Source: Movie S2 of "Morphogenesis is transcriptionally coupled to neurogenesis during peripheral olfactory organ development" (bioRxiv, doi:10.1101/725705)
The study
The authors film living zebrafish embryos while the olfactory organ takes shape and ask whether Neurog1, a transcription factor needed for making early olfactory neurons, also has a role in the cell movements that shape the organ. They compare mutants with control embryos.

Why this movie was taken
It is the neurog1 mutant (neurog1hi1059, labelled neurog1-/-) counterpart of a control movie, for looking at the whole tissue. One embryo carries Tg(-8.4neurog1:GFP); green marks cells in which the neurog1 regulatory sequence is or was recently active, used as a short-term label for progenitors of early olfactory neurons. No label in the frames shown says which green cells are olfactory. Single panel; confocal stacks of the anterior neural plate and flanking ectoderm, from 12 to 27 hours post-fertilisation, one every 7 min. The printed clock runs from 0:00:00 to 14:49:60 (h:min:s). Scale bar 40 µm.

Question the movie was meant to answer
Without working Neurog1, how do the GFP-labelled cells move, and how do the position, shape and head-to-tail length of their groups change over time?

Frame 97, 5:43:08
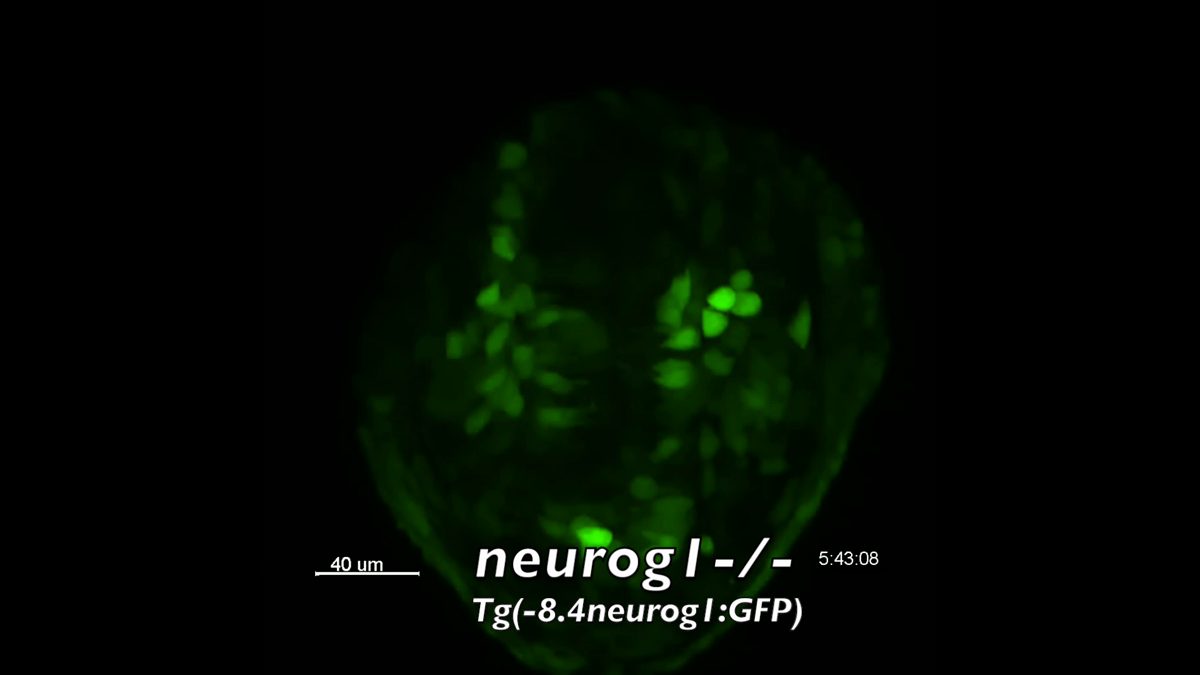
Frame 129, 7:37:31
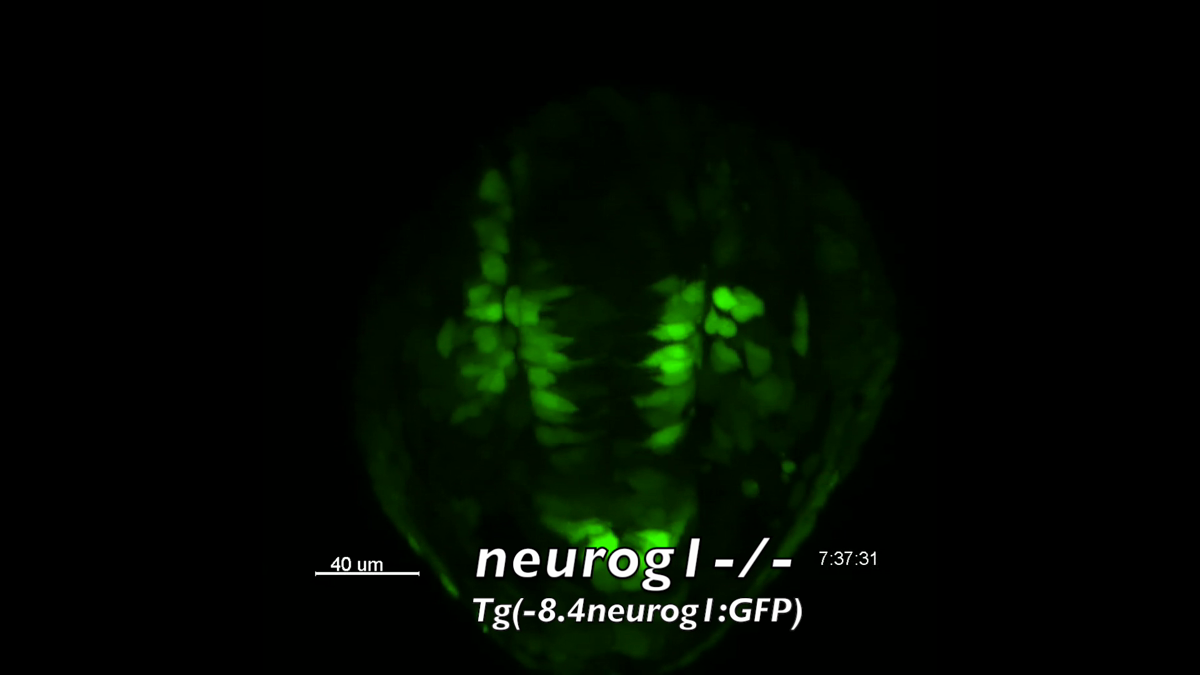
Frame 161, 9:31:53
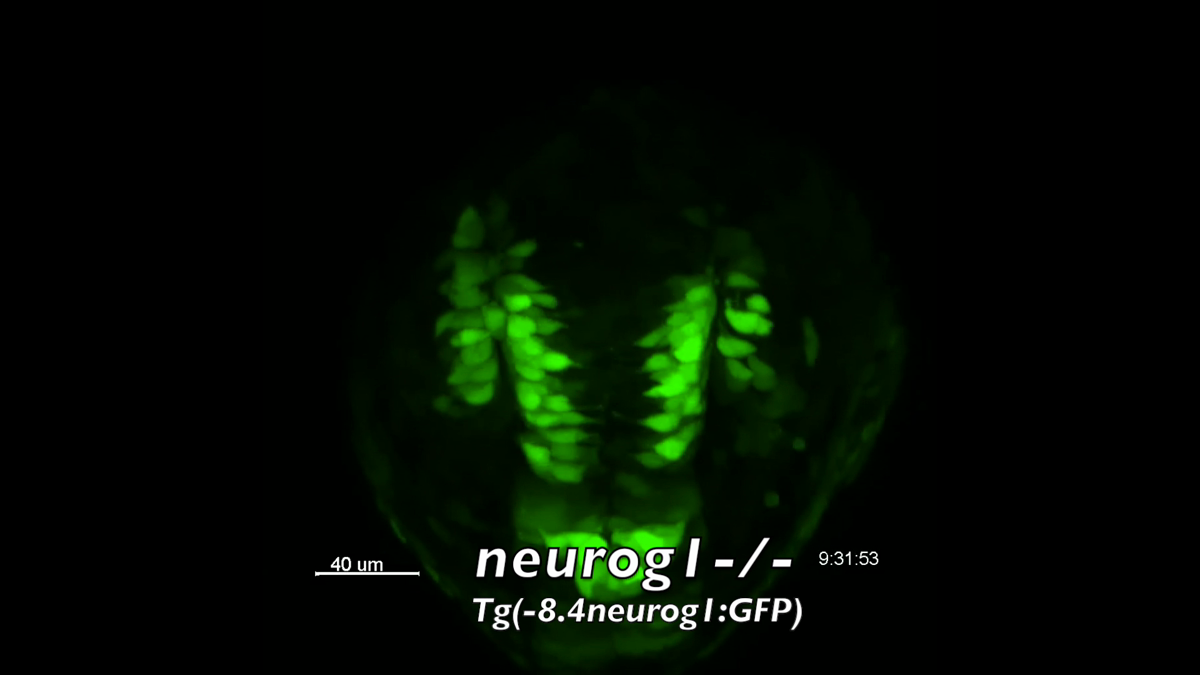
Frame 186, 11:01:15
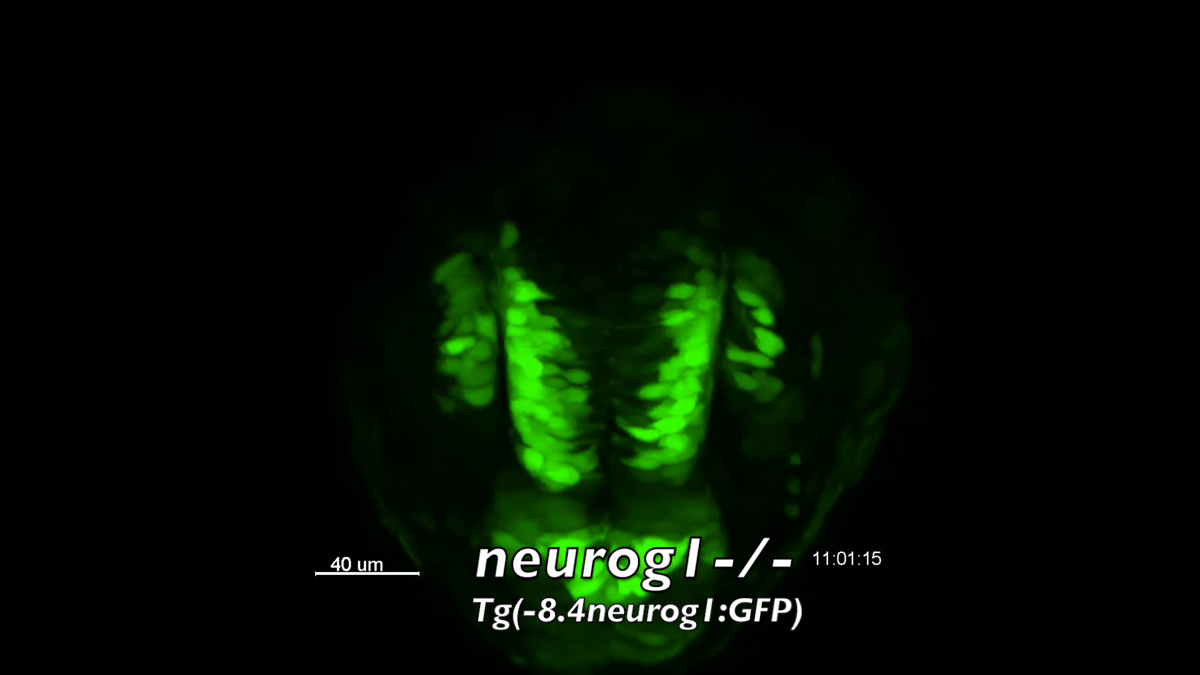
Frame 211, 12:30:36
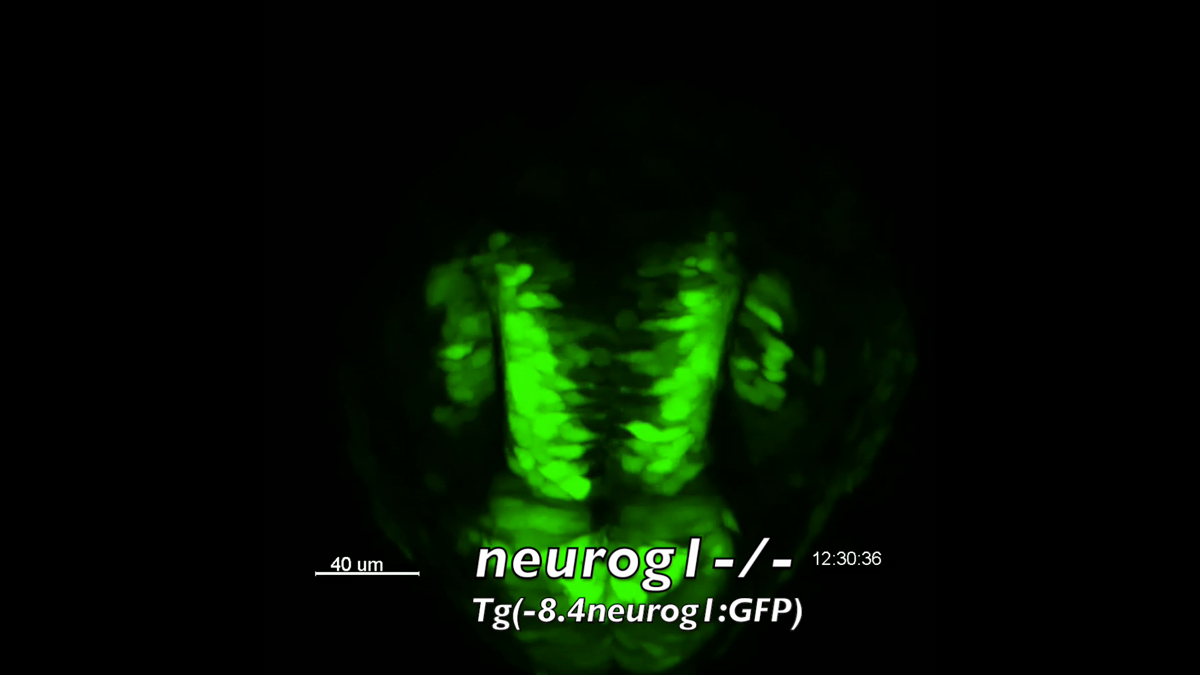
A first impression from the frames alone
Convergence starts late, then the front file moves at normal speed without Neurog1. Seen: the front file stays strung out until about 6 h on the clock. It then moves back steadily onto a nearly stationary rear, taking the group from over 100 µm to about 50 µm between cell centres. Per the notes, the control already has dense bands at 3:48 and its front cells move at a similar 6.5-8 µm per hour. Known: Cxcl12-Cxcr4b signalling is needed for normal convergence. Inference: the front cells may lack an early directional cue that a Neurog1-independent programme later supplies, such as another proneural factor turning on the same receptor. Confounds are one embryo per condition, dim early GFP and forebrain GFP that is also late, so general stage delay is not excluded.

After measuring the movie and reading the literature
Nose cells gather late without Neurog1
In one filmed zebrafish embryo lacking Neurog1, the front cells of the developing nose turn back towards the centre only about five to six hours into filming and then move at a speed within the control range, as the source paper already reports.

The early olfactory neurons of the zebrafish start as a long strip beside the brain and gather at its centre. The reader saw the front of this strip stay spread out for about six hours in a neurog1 mutant, then fold back onto a still rear at normal speed.

No test here, or in the paper, shows what drives the late return; that part is inference. The movement itself is real in the one mutant embryo filmed. Three of three fitted front-file cells turn at 5.2-6.1 h, and two of two cells tracked by the authors in the same embryo turn at 4.7 and 5.3 h. The leader then goes back at 8.9 µm/h, the rear barely moves, and front-to-rear distance falls from 99 to 51 µm. Over 6-9 h the authors' mutant cells move 22 and 27 µm, inside the control range of 17-30 µm. Four of four control cells turn earlier, at 1.3-4.1 h.

Several measurements limit this. Head tissue in the mutant drifts 22-26 µm forward before 6 h, as much as the front cells do, so here they wait rather than advance. Control tissue drifts backward, which shrinks the early difference. Late drift in the mutant is at most 14 of about 50 µm, so the late return stands. The two groups are almost equally long at 5.7 h, and forebrain label is also late, so stage delay of this embryo is not excluded by the movie.

The paper reports the finding. It describes a delay that is overcome, confined mainly to front cells at 12-18 hpf, and plots it in three embryos (Figs 1C, S1B). It shows cxcr4b missing at 12-15 hpf and back at 18 hpf, names neurod4, and restores front-cell behaviour with Cxcr4b (Fig 3). Skin cells look alike in both genotypes (Fig S3).

The proposed late cause is only partly supported. Mutants without Cxcr4b still shorten after 18 hpf, 0.82 to 0.58, so the receptor cannot be the only driver; mutants without Cxcl12a hardly do, 0.82 to 0.76 (Fig S4A). In the movies, after allowing for drift, one of two cxcr4b cells clearly returns and none of two cxcl12a cells does. That is too few to claim a second receptor.

Verdict: confirmed in one embryo, already in the source paper with essentially the same explanation. What remains is a small, undiscussed difference between the receptor and ligand mutants, which is already plotted.

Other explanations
1. STAGE DELAY OF THIS EMBRYO (about 20% as the main cause in this movie). For: forebrain GFP also looks late; one embryo per genotype. Against: paper's middle and posterior cells and skin cells broadly similar to control (Figs 1B, S2A, S3), with a more subtle middle-cell difference; rescue by Cxcr4b.
2. CXCR4B-INDEPENDENT LATE MOVEMENT, through tissue flow or another Cxcl12a receptor (about 40% as a contributor). For: Figs 2B and S4A. In S5 the left cell goes back 32 µm over 6-12.5 h and the right about 19 µm (read from a check positions because its automatic link failed), but tissue goes back 13-14 µm, leaving about 18 and 5 µm. Tissue flow is therefore a real part of it. 
3. DRIFT OR REPORTER TURN-ON as the whole late effect in S2 (under 5%): front-to-rear distance halves and drift is at most 14 of 46-52 µm. Drift does account for the early forward movement in S2.

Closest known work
Nearest opened: the source preprint 10.1101/725705 - same embryo, same delay, recovery, and receptor timing; nothing of the observation is left as new. PMC5561127 (passages read): normal convergence of ngn1:gfp cells then lateral movement; same reporter, no neurog1 mutant in the passages read. PMC10463262 (passages read): same lab's local cxcl12a protocol, cites the 2020 Development version; no mutant time course in the passages read. PMC8631670 (search opening only): delayed lateral line migration with Cxcl12a/Cxcr4b; other organ. Miyasaka 2007 and Madelaine 2011 are known only through the source's citations, not opened.

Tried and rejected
Rejected: 'the front first moves forward' in S2 (equals tissue drift); group length as the discriminating measure (99 vs 94 µm at 5.7 h); a sharp 18 hpf start in averaged length (Fig S1B is steady). Failed measurements: middle-cell spheres in S4, one sphere each in S5 and S6 lost by automatic linking (S5 and S6 values then read from a check: cxcl12a left cell about 6 µm back, right 0); own control front track before frame 85; right-side front cell in S2 too dim. Drift differs between rostral and lateral patches by up to 17 µm, so drift-corrected values are ranges.

